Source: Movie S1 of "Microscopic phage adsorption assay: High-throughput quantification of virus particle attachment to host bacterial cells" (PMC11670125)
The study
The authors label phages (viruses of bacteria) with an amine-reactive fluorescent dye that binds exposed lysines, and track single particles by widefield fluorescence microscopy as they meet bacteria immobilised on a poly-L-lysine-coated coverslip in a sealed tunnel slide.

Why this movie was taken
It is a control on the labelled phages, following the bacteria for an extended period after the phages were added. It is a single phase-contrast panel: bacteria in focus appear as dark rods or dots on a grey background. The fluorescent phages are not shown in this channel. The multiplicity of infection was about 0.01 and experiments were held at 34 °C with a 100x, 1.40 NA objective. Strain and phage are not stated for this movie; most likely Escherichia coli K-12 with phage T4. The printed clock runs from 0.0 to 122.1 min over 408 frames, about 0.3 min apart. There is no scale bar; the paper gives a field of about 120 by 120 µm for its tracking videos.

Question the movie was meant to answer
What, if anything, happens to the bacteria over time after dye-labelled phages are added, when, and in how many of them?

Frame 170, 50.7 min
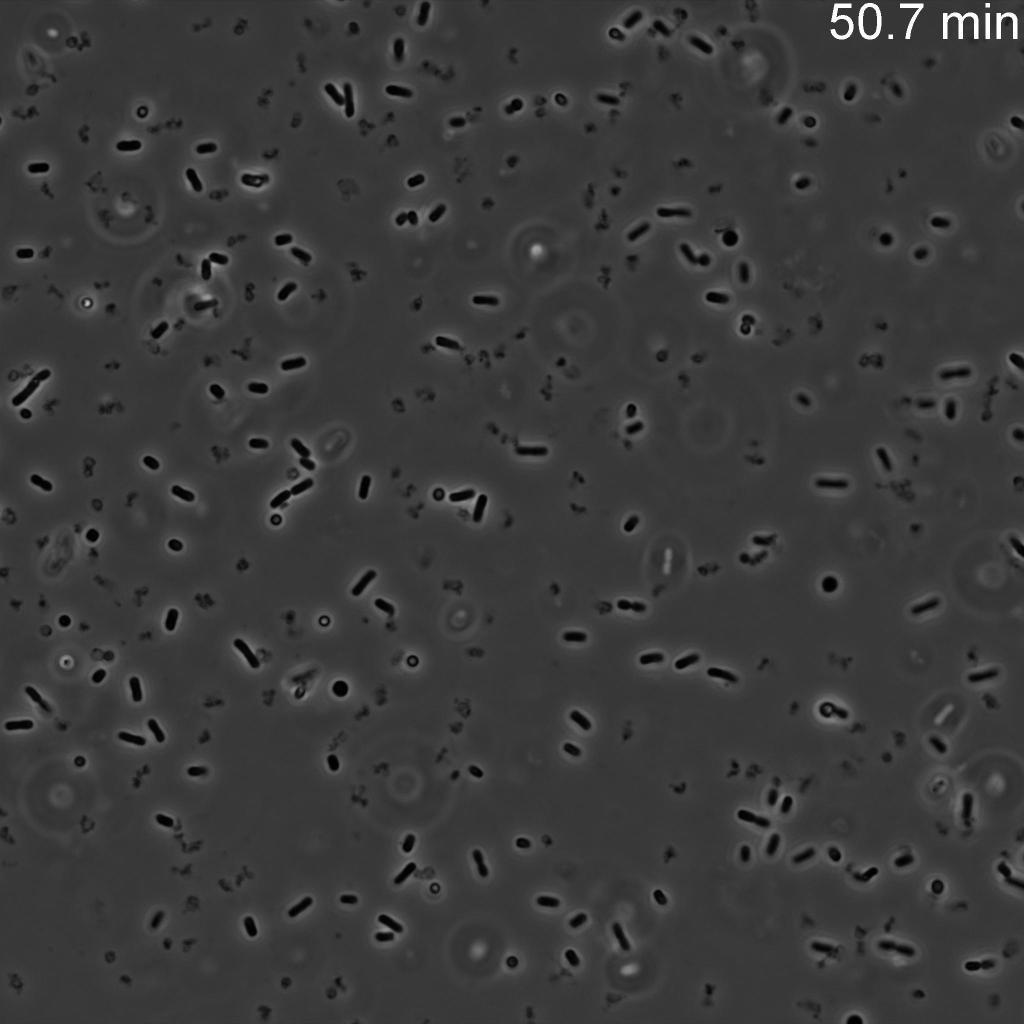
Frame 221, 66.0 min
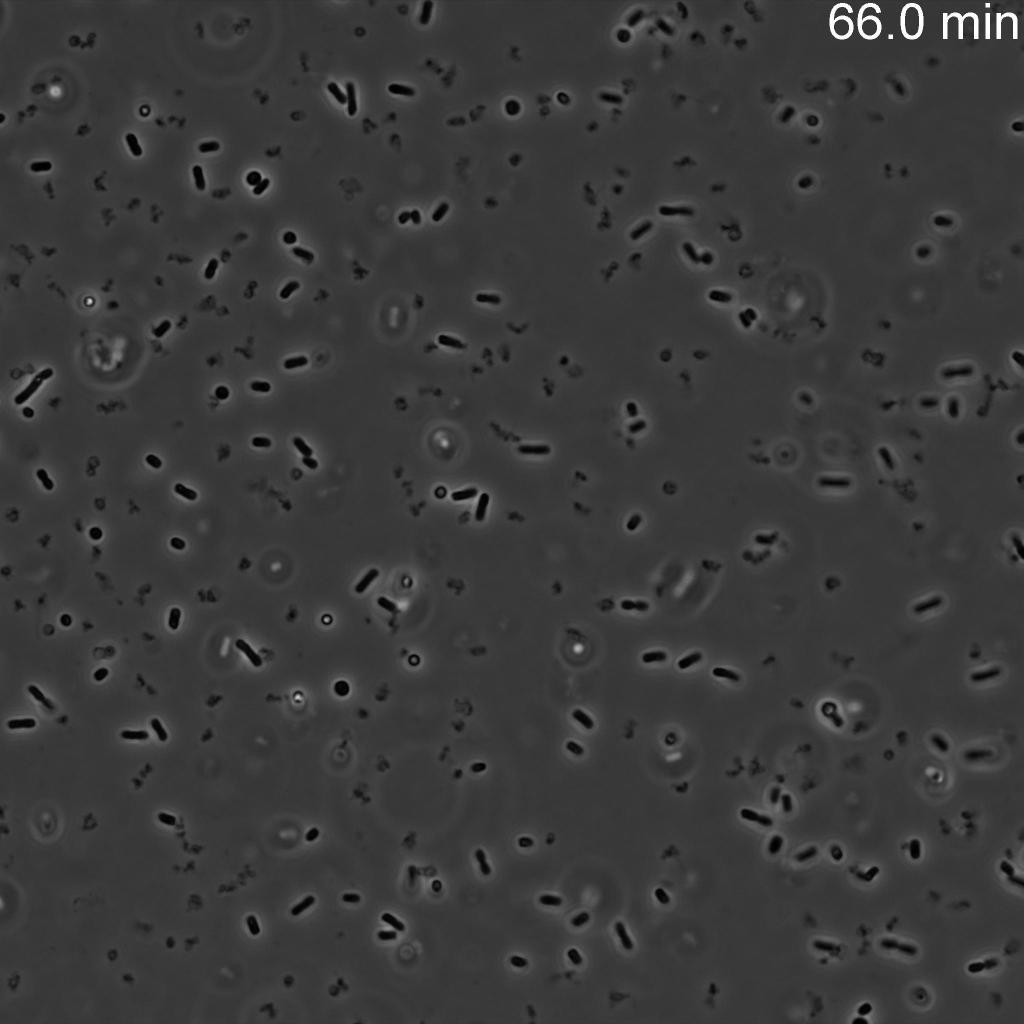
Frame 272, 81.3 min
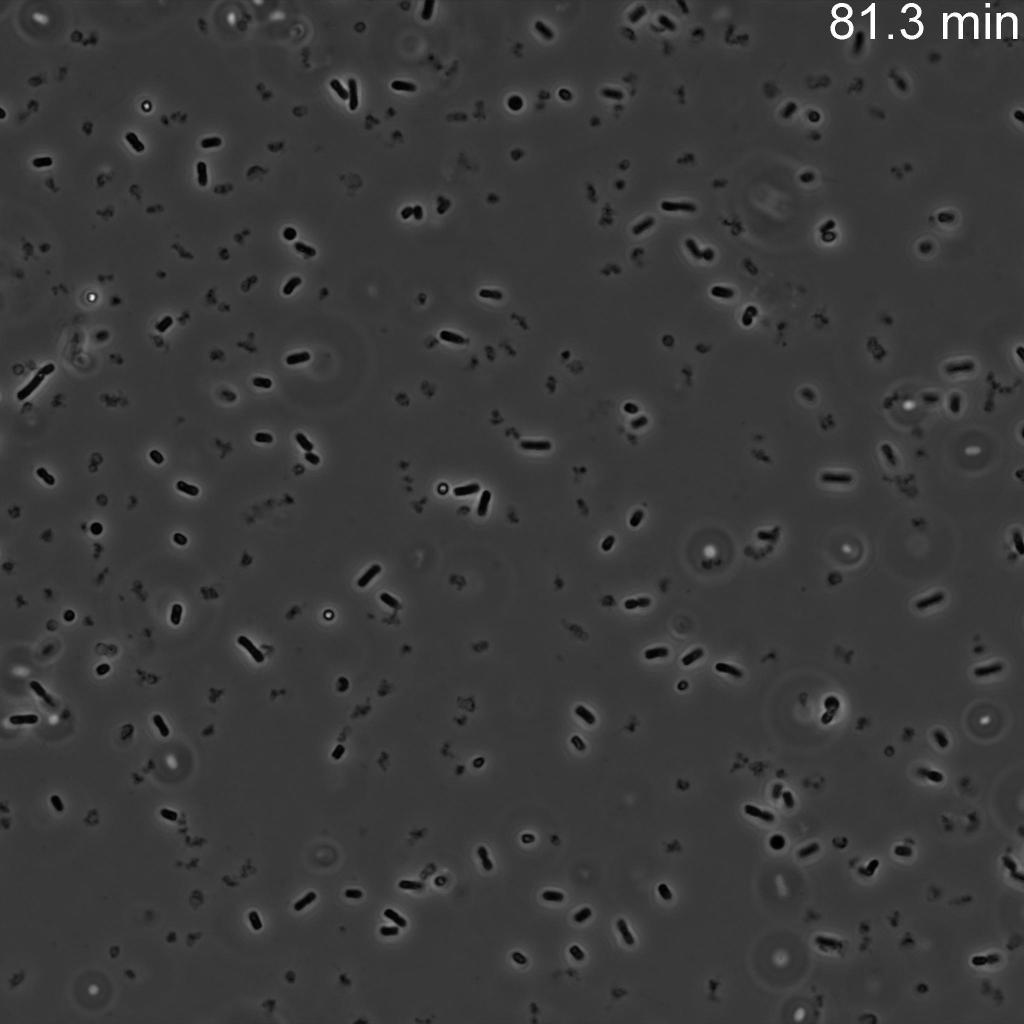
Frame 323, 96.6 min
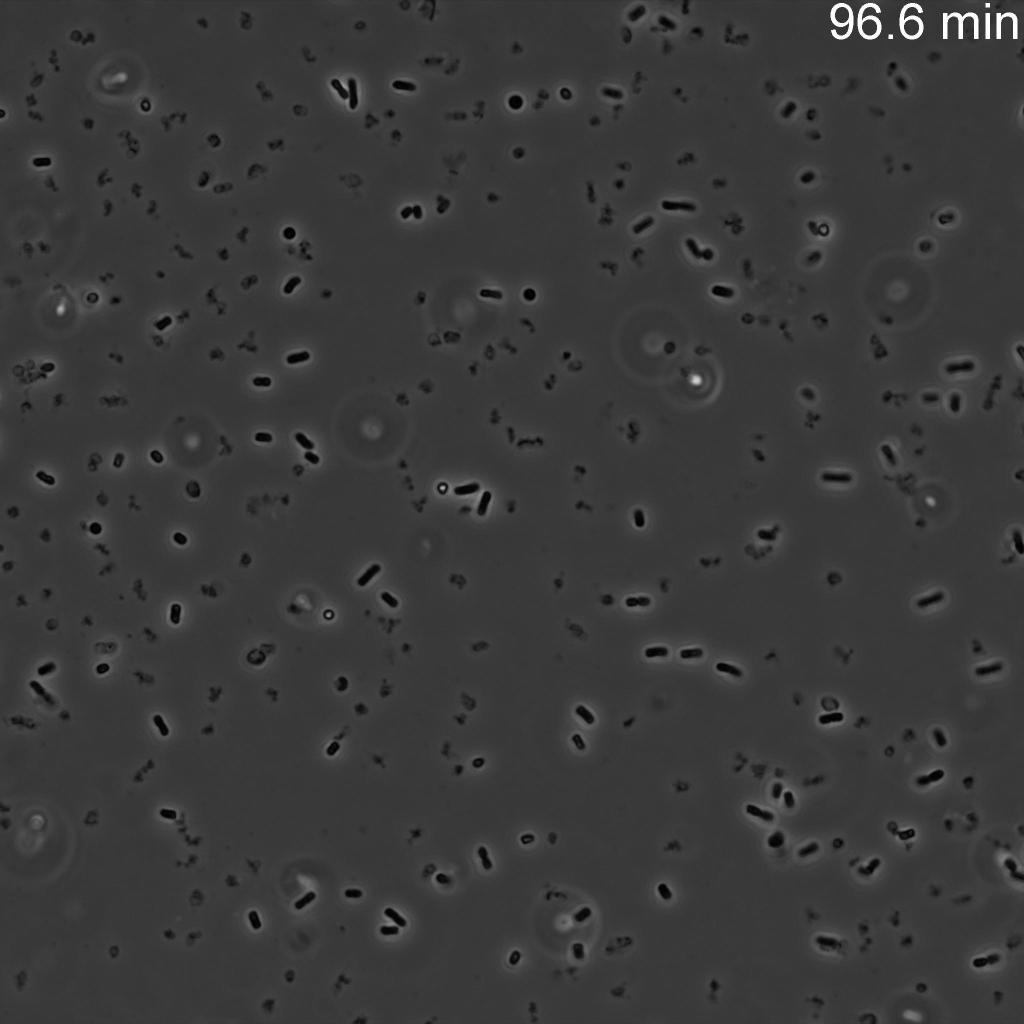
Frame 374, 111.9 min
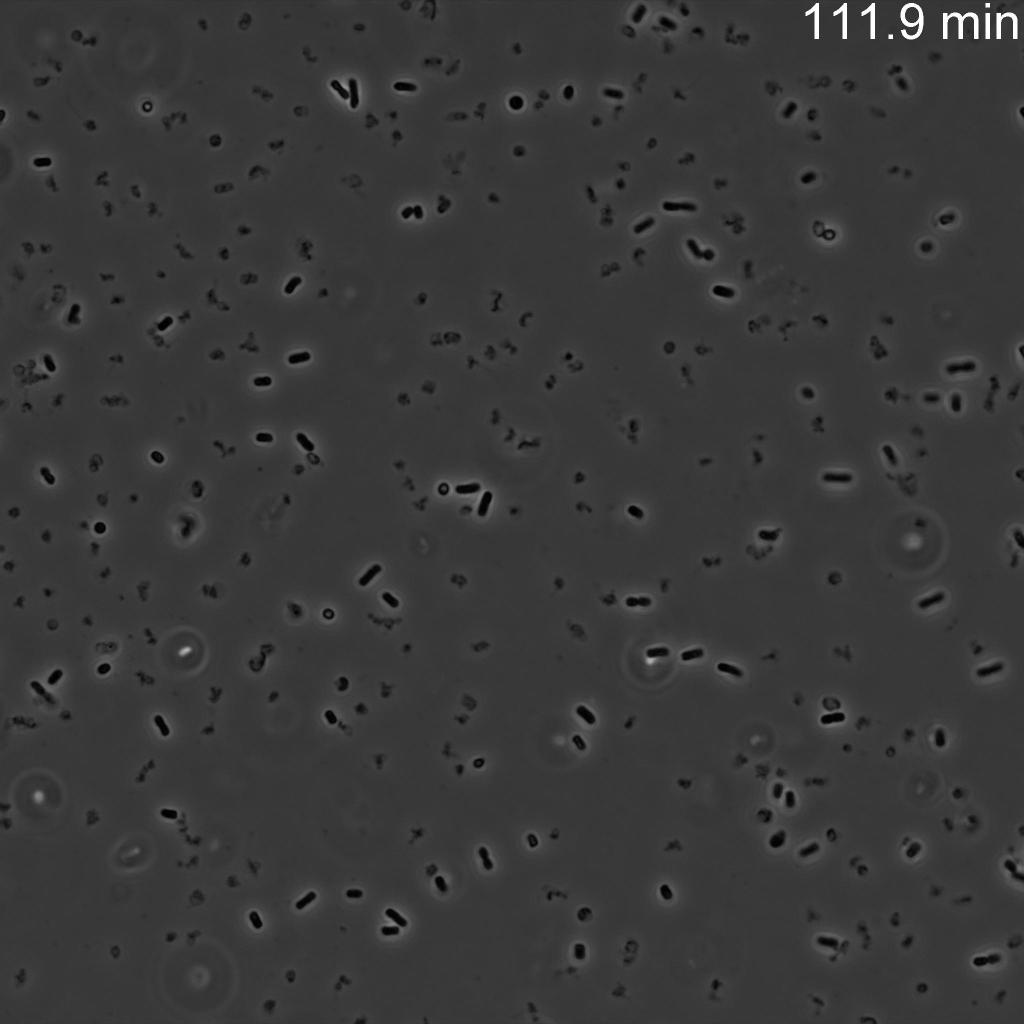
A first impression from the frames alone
Survivors neither grow nor lyse in a second wave: possible lysis inhibition. Frames: more than 100 dark cells remain after the wave and roughly 70 at the end. They do not visibly lengthen or divide, they fail sporadically, and no new peak follows one cycle after the wave. Established knowledge: in wild-type T4, superinfection during the latent period delays lysis for a long time, and T4 infection stops host growth. Inference: progeny from the wave may have superinfected the remaining cells and put them in lysis inhibition. This would explain the lack of growth, the dark cytoplasm and the irregular late collapse together. Resistant cells in a working medium should instead grow.

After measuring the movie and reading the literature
Surviving bacteria were not growing beforehand either
About a quarter of the attached bacteria stay intact for two hours without growing, but before the main burst of lysis 133 of 136 measured cells had not lengthened noticeably either, so lack of growth is no sign that phages were delaying lysis.

The test that would settle this cannot be run: there is no phage-free slide, no infection reporter and no second movie. What follows holds for one field of view.

The first reader's observation is right. After the main lysis wave (peak loss at 30-35 min, 37 of 155 cells at risk), 158 tracked dark cells remain at 42 min and 66 last to 118 min. Over those 76 minutes, 0 of 58 measurable cells exceed 1.2 times their length; a synthetic 1.2x stretch is recovered as 1.196, so growth would be seen. Late losses are mostly abrupt collapses. No second wave is shown: 7 of 81 at 60-65 min is not significant (p=0.36), although 48 late events could not reveal a weak one.

The step to lysis inhibition is not supported. It treats non-growth as something progeny phages imposed after the wave. But before the wave, only 3 of 136 cells exceed 1.2x between 3 and 24 min, and 0 of 81 between 8 and 34 min, alike in cells that lyse, cells lost later, and survivors. Two of the three are tilt or displacement; one survivor may really have lengthened slowly. The paper gives MOI ~0.01. Even if all loss by 42 min were first infections, about half the cells were uninfected (mean 0.70) and should have grown in LB at 34 C. So non-growth does not mark superinfection by progeny.

The likeliest cause, inferred and not shown, is the preparation: PBS washes, poly-L-lysine, a sealed slide. PMC6703423 says polylysine stresses E. coli envelopes and lowers membrane potential. The main rival is that nearly all cells were infected before filming and T4 shut off growth; the heavy early loss fits that better than MOI 0.01 does.

Other checks give lysis inhibition no help. Losses fall late (35 per 522 cell-bins, then 13 per 564; my arithmetic on a check, split chosen afterwards). Survival shows no significant link to lysed neighbours, a weak test. Lysis inhibition in individual survivors is not excluded.

The nearest paper, PMC10491631, already describes single E. coli surviving T4 without doubling and suggests lysis inhibition. The source paper says only that a majority lysed; Figs 1 and S1-S3 do not show survivors over time. This is a real but ordinary observation with an unsupported mechanism.

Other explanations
1. Lysis inhibition by wave progeny (first reader), ~12%. FOR: phage is probably T4; inhibition can last hours and unsynchronised collapse over an hour; not excluded for individual survivors. AGAINST: non-growth precedes the progeny; losses fall late, 35 per 522 cell-bins at 40-70 min versus 13 per 564 at 70-115 (my arithmetic on; split chosen after seeing the data, so exploratory). Neighbour test: no significant link of survival with lysed neighbours at four radii (p 0.08-0.79); survivors had slightly fewer, and diffusing phage makes the test weak either way.
2. Nearly all cells infected before frame 1, with T4 shut-off and then stalling or lysis inhibition, ~15%. FOR: explains early arrest; most cells are lost by ~42 min, hard to square with MOI 0.01. AGAINST: stated MOI; survivors intact at 2 h need another cause.
3. Stalled or slow infection of arrested hosts (T4 hibernation or scavenger modes, PMC5014867), ~15% as the main fate of survivors. AGAINST: shown in 48-h stationary cultures, not here.
4. Resistant or receptor-poor survivors, ~15% as a contribution. Non-growth does not exclude them because almost nothing grows.
5. Artefact (drift, focus, edges, threshold). It explains the last-frame dip, some shrinkage and most apparent elongators; it does not explain non-growth, since a 1.2x stretch is recovered.

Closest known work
Nearest: PMC10491631 (opened). T4 on single E. coli in microfluidic refuges; names 'survivors without doubling', finds survivors not genetically resistant, and suggests lysis inhibition at high phage dose. Same: individual non-doubling cells surviving T4, and the same proposed mechanism. Differs: confined cells under flow, 24 h. Left as new here: only a count and timing on poly-L-lysine in a sealed slide, and the fact that this movie's cells were not growing beforehand; no new biology.
PMC6832632 (opened): review of T-even lysis inhibition and collapse; broth cultures.
PMC6703423 (opened): says polylysine stresses E. coli and lowers membrane potential; no phage.
PMC5014867 (opened): T4 hibernation and scavenger responses; stationary cells.
PMC7969764 (opened): T4 on surface-anchored E. coli, gradual lysis; lipid bilayer coating.
PMC7138128 (opened): coating effects on E. coli adhesion and viability vary with strain and buffer; no phage.
PMC11961536 (opened): T7 lysis of surface-attached E. coli with a few intact cells left; there surface-attached cells did grow, though without poly-L-lysine evidence in the passages read.

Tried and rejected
Plain threshold counts: confounded by ghosts and last-frame brightness. First tracking script gave no output and was rerun in parts. Second peak at 60-65 min: not upheld after visual check and clean-loss filter. Apparent elongators: mostly edge, tilt, focus or merging, with one survivor left possible. Neighbour dependence: none significant, weak test. Survivor shrinkage as biology: not pressed. Searches for poly-L-lysine effects did not return the primary papers cited by PMC6703423, so these are unread. A search for single-cell T4 lysis inhibition on surfaces returned no direct match.

